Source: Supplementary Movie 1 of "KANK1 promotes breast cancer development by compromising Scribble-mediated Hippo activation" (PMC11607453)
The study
The authors ask what KANK1, a protein known from focal adhesions, does in breast tumours. They use mice in which the PyMT oncogene transforms the luminal epithelial cells of the mammary gland, with KANK1 present (WT) or deleted (KO). Small clusters of tumour cells are isolated from the tumours and grown as tumoroids in a basement-membrane gel (Matrigel/BME), without the tumour's stromal cells.

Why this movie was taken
It is the KANK1-WT member of a pair; a separate movie shows a KANK1-KO tumoroid. The label in the frames reads PyMT-KANK1-WT. It is a single greyscale panel from an inverted light microscope, with no fluorescent marker mentioned for the live imaging. One image was taken every hour; the printed clock runs from 0 to 112 hr. No scale bar is visible in the first and last frames. In the paper, tumoroid size is measured as its area in the image, relative to its starting area.

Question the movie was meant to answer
How do the size and shape of a tumoroid made from KANK1-expressing tumour cells change over about five days in culture?

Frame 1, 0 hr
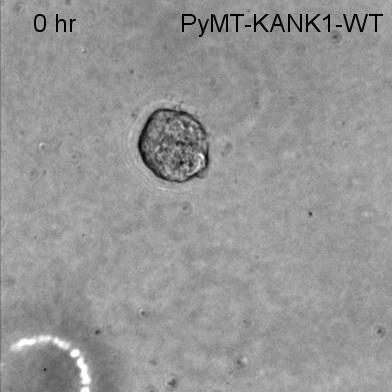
The tumoroid is a compact ball of mammary luminal epithelial cells transformed by PyMT, an oncogene that engages Src, PI3K-Akt and Ras-MAPK signalling and so drives proliferation and survival. In such epithelia, E-cadherin junctions and cortical actomyosin hold the cells together, while integrins bind the laminin-rich gel and assemble adhesions linked to actin. KANK1 normally sits at the rim of these adhesions, where it binds talin and helps connect them to cortical microtubule-capturing complexes, so it could influence both how cells grip the matrix and how they respond to growth signals. With stromal cells removed, growth here should depend on the tumour cells, the gel and the medium; the KO partner movie is needed to assign any effect to KANK1.

At 0 hr the cells are already cohesive: they form one nearly round cluster with a smooth, sharp outer boundary, as expected if cell-cell adhesion and surface tension dominate. The granular interior shows densely packed cells without an obvious lumen, although unlabelled transmitted light cannot exclude a small one. One small bulge breaks the contour, probably a loosely attached or blebbing cell. No invasive strands enter the gel, so this outline is the baseline for later growth.

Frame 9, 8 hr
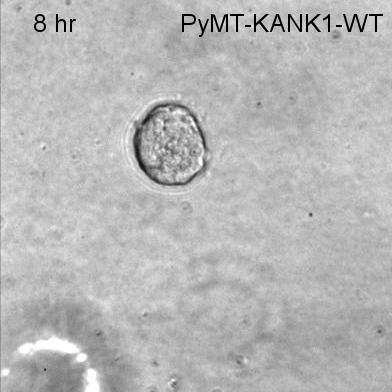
The tumoroid is remodelling from within while beginning, at most, to enlarge slightly. Its cells keep shifting: the interior texture is rearranged every hour, and shallow bulges appear at one part of the surface, flatten and reappear elsewhere. The bulge present at 0 hr is absorbed within a few hours, so it was more likely a transiently protruding surface cell than a loosely attached one. This fits motile cells that exchange positions while staying joined, probably through actomyosin contraction and junction turnover. Whole-cluster rotation, known from other epithelial spheroids in basement-membrane gel, could also contribute.

By 8 hr the outline is slightly elongated and its area is roughly 15% larger. Early growth and division are plausible, but swelling, reorientation or flattening could give the same gain, and no mitosis can be resolved. The paler interior is not evidence of a lumen, because the whole field has brightened. The cells remain cohesive, with no invasive strands.

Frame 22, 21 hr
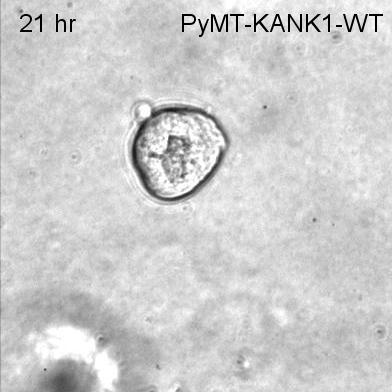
The tumoroid is now growing clearly and developing a darker core inside a paler rim of cells. Its area is roughly 45-50% larger than at 8 hr, and the gain accumulates over the interval, which makes cell growth and division the likely main cause, although swelling or flattening may contribute and no division can be resolved.

From about 10 hr a small dark patch appears near the centre; by 14 hr it is branched, it fades to scattered specks around 16 hr, and by 21 hr it is a broad, angular core. The outer cells may be polarising against the laminin-rich gel and turning their apical sides inward, opening a small lumen. Shifting cells, or a compacted or dying core, could look the same without markers, and the changing form makes stable inside-outside sorting doubtful.

Around 17 hr a round, refractile body emerges at the surface and stays attached, probably an extruded or dying cell, or a large bleb. The opposite side tapers to a blunt corner, suggesting uneven cell pushing or matrix grip, but the surface remains continuous, without invasive strands.

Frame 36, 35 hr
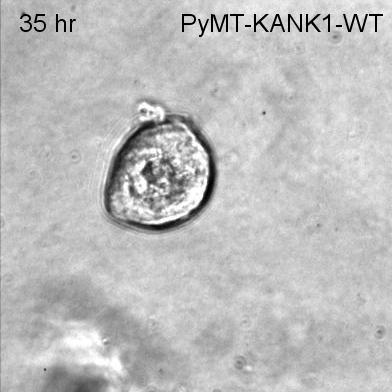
The tumoroid keeps growing as a cohesive mass: its area is roughly 40% larger than at 21 hr, again gained gradually, as expected from continued cell growth and division, although no mitosis can be resolved. The blunt corner of 21 hr rounds off by 23 hr, others come and go at 29 and 31 hr, and another forms by 33-35 hr, so these corners probably reflect transient pushing or gripping by surface cells rather than committed invasion. The cluster's centre also shifts by about a quarter of its diameter. Specks in the surrounding gel move only about a fifth as far, so migration or lopsided growth of the tumoroid probably explains most of the shift.

The attached body stays smooth until about 30 hr, then becomes irregular and lobed by 33-35 hr, which favours a dying cell breaking into blebs over a simple bleb. It stays nearly in place while the tumoroid moves, so the gel may be holding it.

The core widens into a ring-like patch at 26-29 hr, collapses by 31 hr and then splits and reforms, without expanding steadily; shifting cells, debris or small unstable cavities fit as well as a lumen.

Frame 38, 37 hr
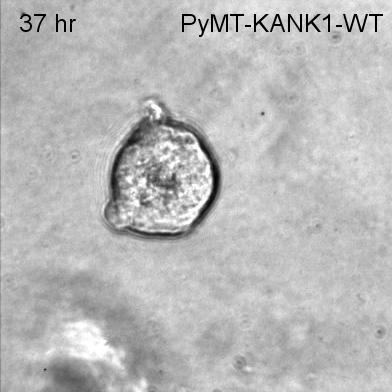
One surface cell, or a large bleb from it, now stands out from the cluster at the blunt corner seen at 35 hr. The corner is still nearly continuous at 36 hr, with a slight notch beside it; by 37 hr it is a smooth, rounded bulge of roughly cell size. Its outer edge stays about where the corner was while the neighbouring surface draws inward, so the cell probably holds its grip on the gel as the cohesive mass shifts and contracts around it. Rounding for division or early extrusion could look similar, and a blunt bulge is not an invasive strand.

The attached body shrinks from a lobed form to a smaller, compact one, supporting a dying cell that is condensing or shedding fragments. The tumoroid surface now peaks toward it, suggesting that they remain linked. The core's dark features weaken, again arguing against a stable lumen. Area changes too little over these two hours to judge growth.

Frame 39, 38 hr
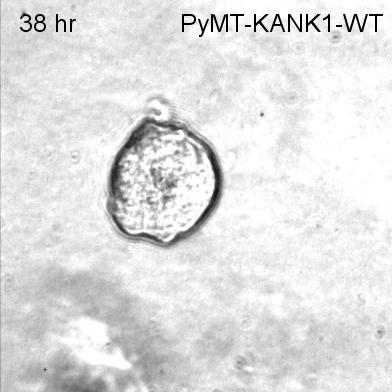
The surface cells are reshaping within an hour while the tumoroid stays sealed. The cell-sized bulge of 37 hr has almost gone: its tip has drawn in slightly and the surface beside it has moved outward, leaving only a shallow bump. This quick recovery argues against extrusion or escape and fits a cell, or a bleb, being pulled back by cortical actomyosin and cell-cell adhesion. Brief rounding for division remains possible, but no daughter cells can be resolved. My earlier idea of a firm grip on the gel now looks less secure.

A new blunt peak with a small rounded protrusion appears elsewhere on the surface. It is probably another protruding surface cell, although whole-cluster rotation could have carried part of the old bulge there. It is not an invasive strand.

The dying-looking body remains attached, but the tumoroid's edge now runs unbroken beneath it, suggesting it lies outside the epithelium. Brighter illumination makes the paler interior uninformative, and one hour is too short to judge growth.

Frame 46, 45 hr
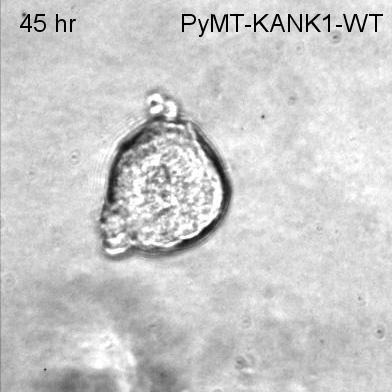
The tumoroid is losing its smooth surface at one site while the rest stays sealed. By 40 hr a pale, cell-sized compartment bulges near the shallow bump of 38 hr, set off by a dark inner boundary. It broadens by 42 hr, stands out as a knob at 43 hr, and turns ragged and lobed at 44 hr, with refractile rounded bodies at its tip by 45 hr. It has outlasted the earlier one- to two-hour bulges, so the recovery at 38 hr did not exclude extrusion here. One or a few cells are probably loosening from their neighbours and blebbing, perhaps dying; active protrusion into the gel is an alternative, but no elongated strand forms.

The older attached body becomes two rounded bodies by 44-45 hr, through fragmentation or a second extrusion, since division seems unlikely in a dying-looking cell. The peak seen at 38 hr smooths away by 39 hr. Meanwhile tumoroid area rises by roughly 15-20%, so growth probably still outpaces any cell loss, although the bulge and flattening contribute.

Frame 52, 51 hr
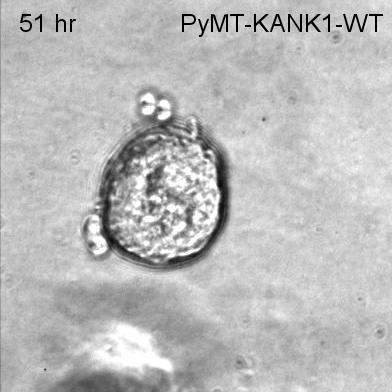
The tumoroid has shed the loosening cells and sealed the surface beneath them. The ragged knob is still joined at 46 hr, but by 47 hr it has resolved into two rounded bodies with a dark tumoroid edge forming behind them. By 48 hr they lie outside as one elongated, lobed body, and the edge is continuous. This supports extrusion over active invasion: neighbouring cells probably contracted actomyosin and rebuilt junctions to close the gap. The shed material looks like blebbing, dying cells, but death is unproven without a marker.

With its corner gone, the cohesive mass rounds up, and its area grows by perhaps 5-10% even without the lost material. The older pair of bodies stays put as the surface draws away, so the gel probably holds them. Near them a thin, blunt finger appears at 49 hr and persists to 51 hr; it may be a tether left by the receding surface, a protrusion or cell debris, but it does not lengthen like an invasive strand.

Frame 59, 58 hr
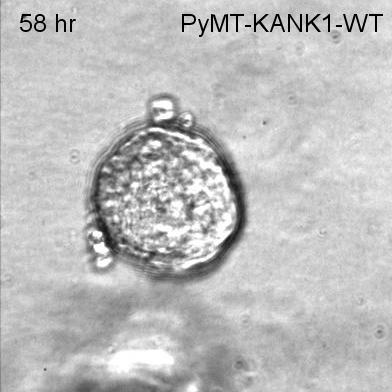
The tumoroid is expanding as a sealed, cohesive mass and becoming rounder, its area rising by roughly 30%. The gain is gradual to 57 hr, consistent with cell growth and division, although no mitosis can be resolved. The cluster then widens by about a tenth within the last hour, too fast for proliferation alone, so flattening, reorientation or relaxation of cortical tension probably contributes.

The thin finger shortens from 52 hr and by 56 hr is a small rounded body on the surface. This argues against an invasive strand and fits a collapsing tether, a retracting protrusion or cell debris. The material shed by 48 hr breaks into a chain of refractile lobes from about 54 hr, strengthening the case for apoptotic-like fragmentation. The older pair packs into one blocky body as the growing surface closes up to it.

The dark central patch narrows to a slit and fades by 56 hr, again giving no sign of a stable lumen.

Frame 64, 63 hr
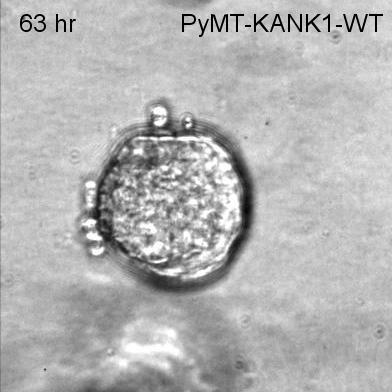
The tumoroid remains a sealed, cohesive ball and keeps growing, but more slowly than over the previous seven hours: its area rises by roughly 10%, part of which may be shape change. The extra width gained at 58 hr persists, so that step was not a brief relaxation, though its cause is still unresolved. Surface cells keep reshaping: at 59 hr the edge dents beside the shed chain and a blunt corner forms on the far side, yet both largely smooth out by 60 hr, as expected if cortical tension and cell-cell junctions restore the contour.

At 60 hr a second row of small refractile bodies appears beside that chain and persists. It may be newly shed cell fragments, or older debris uncovered as the tumoroid shifts away from that side. The older blocky body shrinks and rounds by 60-61 hr, supporting condensation or breakdown of dying cells. Neither cluster extends into the gel as an invasive strand, and the granular interior shows no clear lumen.

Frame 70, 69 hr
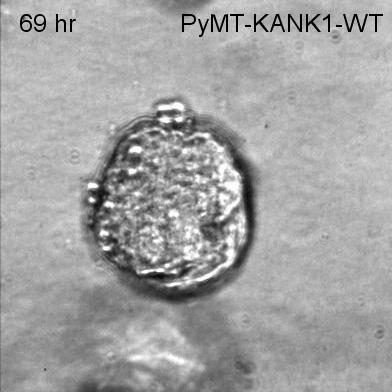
The tumoroid holds its size until about 66 hr and then grows again, its area rising by roughly 10-15% by 69 hr, mostly along the axis toward the older shed body. The gain is uneven, so cell growth and division probably combine with shape change; no mitosis can be resolved.

Much of the spread comes late, against the debris. By 68 hr the surface bulges out beside the lower part of the shed chain, and by 69 hr those refractile bodies lie within the outline. The expanding epithelium may be pushing past or enclosing them, or simply overlapping them in projection; uptake by tumour cells is possible but unproven. The older body widens, then appears as paired lobes by 68 hr and packs against its small neighbour by 69 hr, as the surface closes up to both.

Opposite the chain, a dark patch appears just inside the rim at 66 hr and persists, gaining a curved border by 68 hr. It could be a small cavity, a fold between surface cells or a dying cell. No invasive strand forms.

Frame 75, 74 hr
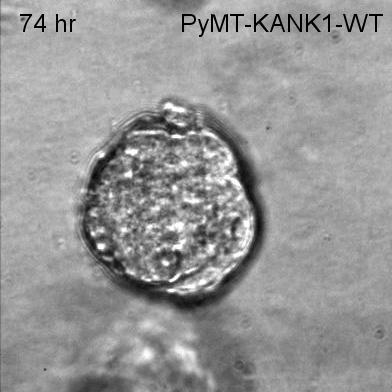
The tumoroid keeps growing as a cohesive mass, its area rising by roughly 10%, and it spreads sideways more than along its long axis, so it ends slightly rounder overall. The gain builds over several hours, consistent with cell growth and division plus some reshaping; no mitosis can be resolved.

The expanding epithelium now reaches the upper part of the shed chain. Those refractile bodies still project at 72 hr but are largely lost against the advancing edge by 73-74 hr, as the lower ones were earlier. Overgrowth, overlap in projection or breakdown all fit, and uptake remains unproven. The older paired body becomes irregular from 73 hr, probably through further disintegration.

On the side opposite the chain, surface cells push out a blunt corner at 73 hr, and by 74 hr a shallow notch separates two broad bulges, suggesting uneven tension or local crowding rather than invasion. The dark patch there broadens, then breaks up by 74 hr, which weakens the case for a stable cavity. A small ring with a bright centre appears elsewhere at 74 hr, possibly a rounded or dying cell or a vacuole.

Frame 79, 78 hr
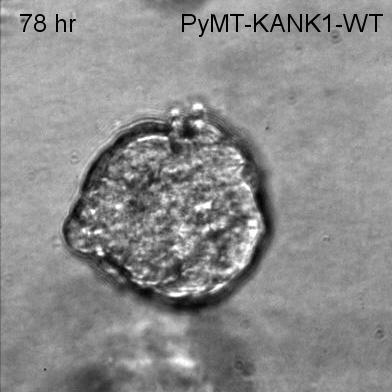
The tumoroid is spreading sideways as surface cells push out on two opposite sides. It widens by about 11% while its height changes little, and its area rises by roughly 10%; growth probably contributes, but much of the change is in shape.

On the side that met the shed chain, a blunt corner appears at 75 hr, advances each hour and by 78 hr is a rounded lobe about one to a few cells across. Local crowding, active protrusion or early extrusion, as at 40-47 hr, could explain it; it is broad and sealed, not an invasive strand. The opposite corner sharpens to a point at 77 hr and blunts by 78 hr, consistent with brief pulling or pushing restrained by cortical tension, while the notch beside it persists.

The older dying-looking body breaks into small refractile beads, supporting apoptotic-like fragmentation, with a dark cleft in the surface beneath by 78 hr. The ring seen at 74 hr is gone by 76 hr, so it was not a stable vacuole or cavity.

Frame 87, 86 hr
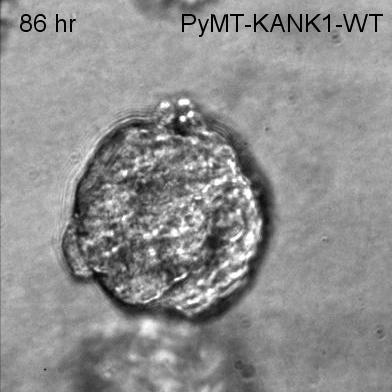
The tumoroid is growing and rounding out while the lobe seen at 78 hr is set apart from it, either as a group of cells bulging out behind a contractile cleft or as early extrusion of one or a few cells. Notches deepen beside the lobe from 81-83 hr, and by 85 hr it is a distinct knob. By 86 hr it lies as a flattened cap against a dark edge that now runs behind it. Its tip hardly advances while the neighbouring surface fills outward, so active invasion looks unlikely; it is still attached, and its fate is open.

Overall area rises by roughly 10%, mostly along the axis that did not grow before 78 hr, consistent with cell growth and division plus reshaping. The pointed corner opposite the lobe smooths away by 85-86 hr.

Curved borders sharpen inside from 83 hr, and one meets a shallow surface notch by 86 hr. They may be folds between cell groups sliding over one another; a nearby dark spot is too new to call a lumen. The cleft under the older dying-looking body closes, leaving refractile beads outside.

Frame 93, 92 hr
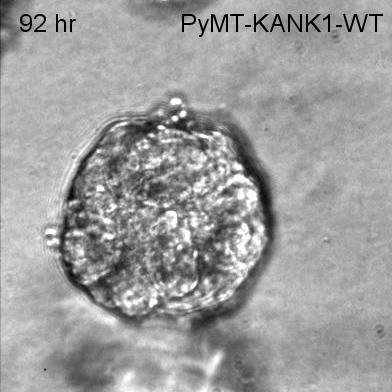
The tumoroid restores a smooth, sealed surface where its lobe stood, without visibly releasing a body of that size. By 87-88 hr the notches beside the lobe have almost closed, a continuous edge runs where the cap was, and the surrounding epithelium has filled out nearly level with it. Most of the lobe was probably drawn back through junction rebuilding, cortical tension and crowding by neighbours, although part of the thin cap may have left the focal plane or broken down. A small refractile body appears at that edge at 89 hr, and two more beads stand outside slightly farther along it from 90 hr, with an unbroken edge behind. These may be blebs or fragments from one or more dying cells, or older debris re-exposed; no strand forms.

Area rises by roughly 5-10%, mostly sideways, so growth is modest and cannot be separated from flattening. Inside, the dark spot stretches into a cleft at 87 hr, then shrinks and shifts. Curved borders change shape from hour to hour, although one near the base recurs, fitting moving folds between cell groups better than a stable lumen. A fainter dark patch nearer the centre persists, but its nature is unclear. The older refractile beads become a smaller cluster outside the surface.

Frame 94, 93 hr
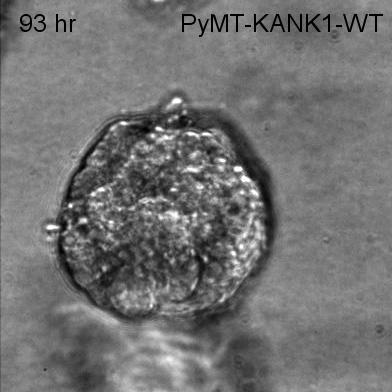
The tumoroid holds its size over this hour while its cells keep shifting inside a sealed surface. Its outline almost overlaps that of 92 hr: the side bearing the most recently shed beads moves out slightly and the adjoining shoulder flattens, as local changes in cortical tension or crowding would produce. One hour is too short to judge growth.

Inside, much of the fine texture rearranges, but the curved border near the base and the oblique dark cleft beside it stay in place. Together they partly outline a rounded group of cells, with a paler lobule at the surface, so some boundaries between cell groups last at least an hour. They still look more like folds or contacts than a lumen, although darker illumination exaggerates the contrast. Two small dark spots near the rim are too new to interpret.

The refractile beads at both sites change shape but remain outside, consistent with dying-cell debris, and no invasive strand forms.

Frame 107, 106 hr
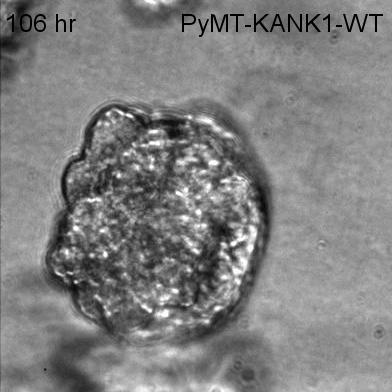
The tumoroid is changing from a ball into a lobed mass on one flank, while the opposite flank stays smooth. Small notches show by 94 hr, the outline partly rounds again at 97 hr, and by 100 hr clefts separate several lobes. Two next to each other deepen through 106 hr, while a broader one bulges toward the base. They share the granular texture of the main mass and keep sharp, continuous borders, so they are probably cell groups budding together, driven by local crowding or division with contractile, adhesive clefts between them. Earlier lobes were drawn back or partly shed, so their permanence is open; none forms an invasive strand.

Area rises by roughly 13%, mostly before about 100 hr and mainly along the axis toward the base, so growth is slow and mixed with reshaping.

The curved internal border shifts but recurs through 106 hr, supporting a lasting contact or fold between cell groups. The newer flank beads vanish by 95 hr, and beads show briefly at the broad lobe around 101 hr; the older ones persist to 104 hr, then disappear at the edge, through overgrowth, breakdown or focus.

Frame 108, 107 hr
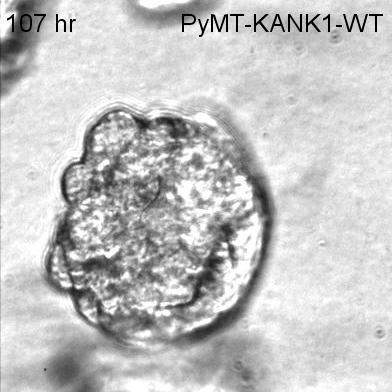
The tumoroid keeps its size while the lobes on its uneven flank become more distinct. The two neighbouring lobes round up, and the notches beside them sharpen without their tips advancing into the gel. This fits cell groups tightening their own cortex while staying joined at the base, rather than cells pushing outward. The lower lobe now has a dark edge behind it, making it a thin cap. It could be flattening over the main mass or starting to separate, but the similar cap at 86 hr was mostly drawn back, so its fate is open. The opposite flank stays smooth, and no invasive strand forms.

Inside, the angular border near the base stays in place, supporting a lasting fold or contact between cell groups. A fine curved line newly visible near the centre may be another such contact, or a surface crease brought into focus. Brighter illumination exaggerates the internal contrast, so neither shows a lumen. One hour is too short to judge growth.

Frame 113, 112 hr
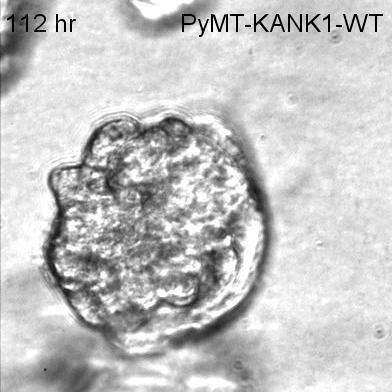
The tumoroid sheds or breaks down the thin cap on its lobed flank and keeps the epithelium sealed beneath it. The cap turns ragged and beaded at 109 hr, shrinks at 110-111 hr and is almost gone by 112 hr, with a continuous dark edge where it sat. This fits blebbing, probably dying cells being extruded while their neighbours hold the surface closed, although some debris may have left focus.

The neighbouring lobes stay joined. The smaller one pushes out into a blunt corner by 110 hr, and by 112 hr the cleft above it continues inward as a dark line, suggesting a contact between cell groups; another bump forms beside the larger lobe. The border near the base becomes scalloped around rounded groups, favouring folds over a lumen.

Area barely changes here, but it has risen several-fold since 0 hr, without invasive strands. Growth therefore continues with KANK1 present; only the KO tumoroid can show whether KANK1 restrains or supports it.

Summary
The tumoroid is a cohesive epithelium whose luminal cells carry PyMT, an oncogene known to drive proliferation and survival signalling. Cell-cell junctions and contractile actomyosin probably keep its surface sealed, while the laminin-rich gel supplies anchorage. Between 0 and 38 hr the smooth ball grows to roughly 2.6 times its starting area, while surface bulges form and are drawn back within hours. From 40 to 48 hr one or a few cells loosen, bleb and are shed, and the edge closes behind them. By 63 hr the cluster is rounder and about 5 times its starting area, with dying-looking debris at two sites. A lobe at 78-86 hr merges back into a smooth edge by 88 hr, probably mostly drawn back, and by 92 hr area is about 8.5-fold. Enlargement then slows further. One flank splits into lobes from about 100 hr, and a thin cap breaks down at 109-112 hr. Cell division probably drives most of the growth, but no mitosis could be resolved and no stable lumen was shown.

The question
This tumoroid enlarges roughly tenfold in projected area over 112 hr. Area grows by about 2-2.5% per hour until about 74 hr, 1.5% per hour to 92 hr and 0.7% per hour afterwards, with only about 15% added after 92 hr. Its shape changes from a smooth ball to a broadly round mass, lobed on one flank (100-112 hr), without invasive strands. In the partner movie, a KANK1-KO tumoroid measured the same way enlarges about 4.5-fold in the same time and stays nearly round. That direction fits KANK1 supporting growth, but one tumoroid of each genotype cannot establish it; starting shape and local surroundings also differ, so replicate measurements are needed. The movie answers the descriptive question clearly for this tumoroid and only partly for KANK1-expressing tumoroids in general, because it shows one example in one focal plane.

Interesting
1. Growth slows late, and lobes form (92-112 hr). The relative rate is already falling before the lobes appear, so lobing is unlikely to be the sole cause. Crowding, limited nutrients, cell loss or growth out of the focal plane could explain the slowing; an out-of-focus body, possibly another tumoroid, lies beside the base from about 60 hr, and others later enter at the field's edge. Lobing could reflect local proliferation or contractile clefts. I am confident of the timing, not of a causal link. Volume imaging with EdU labelling, medium renewal and myosin inhibition would test these.

2. The tumoroid sheds blebbing cells while staying sealed (40-48 and 109-112 hr). Extrusion of apoptotic cells may offset some proliferation. Shedding at 40-48 hr is well supported; apoptosis is probable but unproven. The KO example shows fewer obvious shed bodies, but it is one tumoroid and smaller. Live caspase-3/7 and membrane reporters in replicate WT and KO tumoroids would test whether KANK1 alters the rate.

3. A curved internal border near the base recurs from 92 to 112 hr, becoming scalloped, while nearby texture rearranges. It may be a lasting contact or fold between cell groups, perhaps clonal, or a small cavity. Confidence is low to moderate. Confocal imaging of E-cadherin, laminin and apical markers, with multicolour lineage labels, would distinguish these.

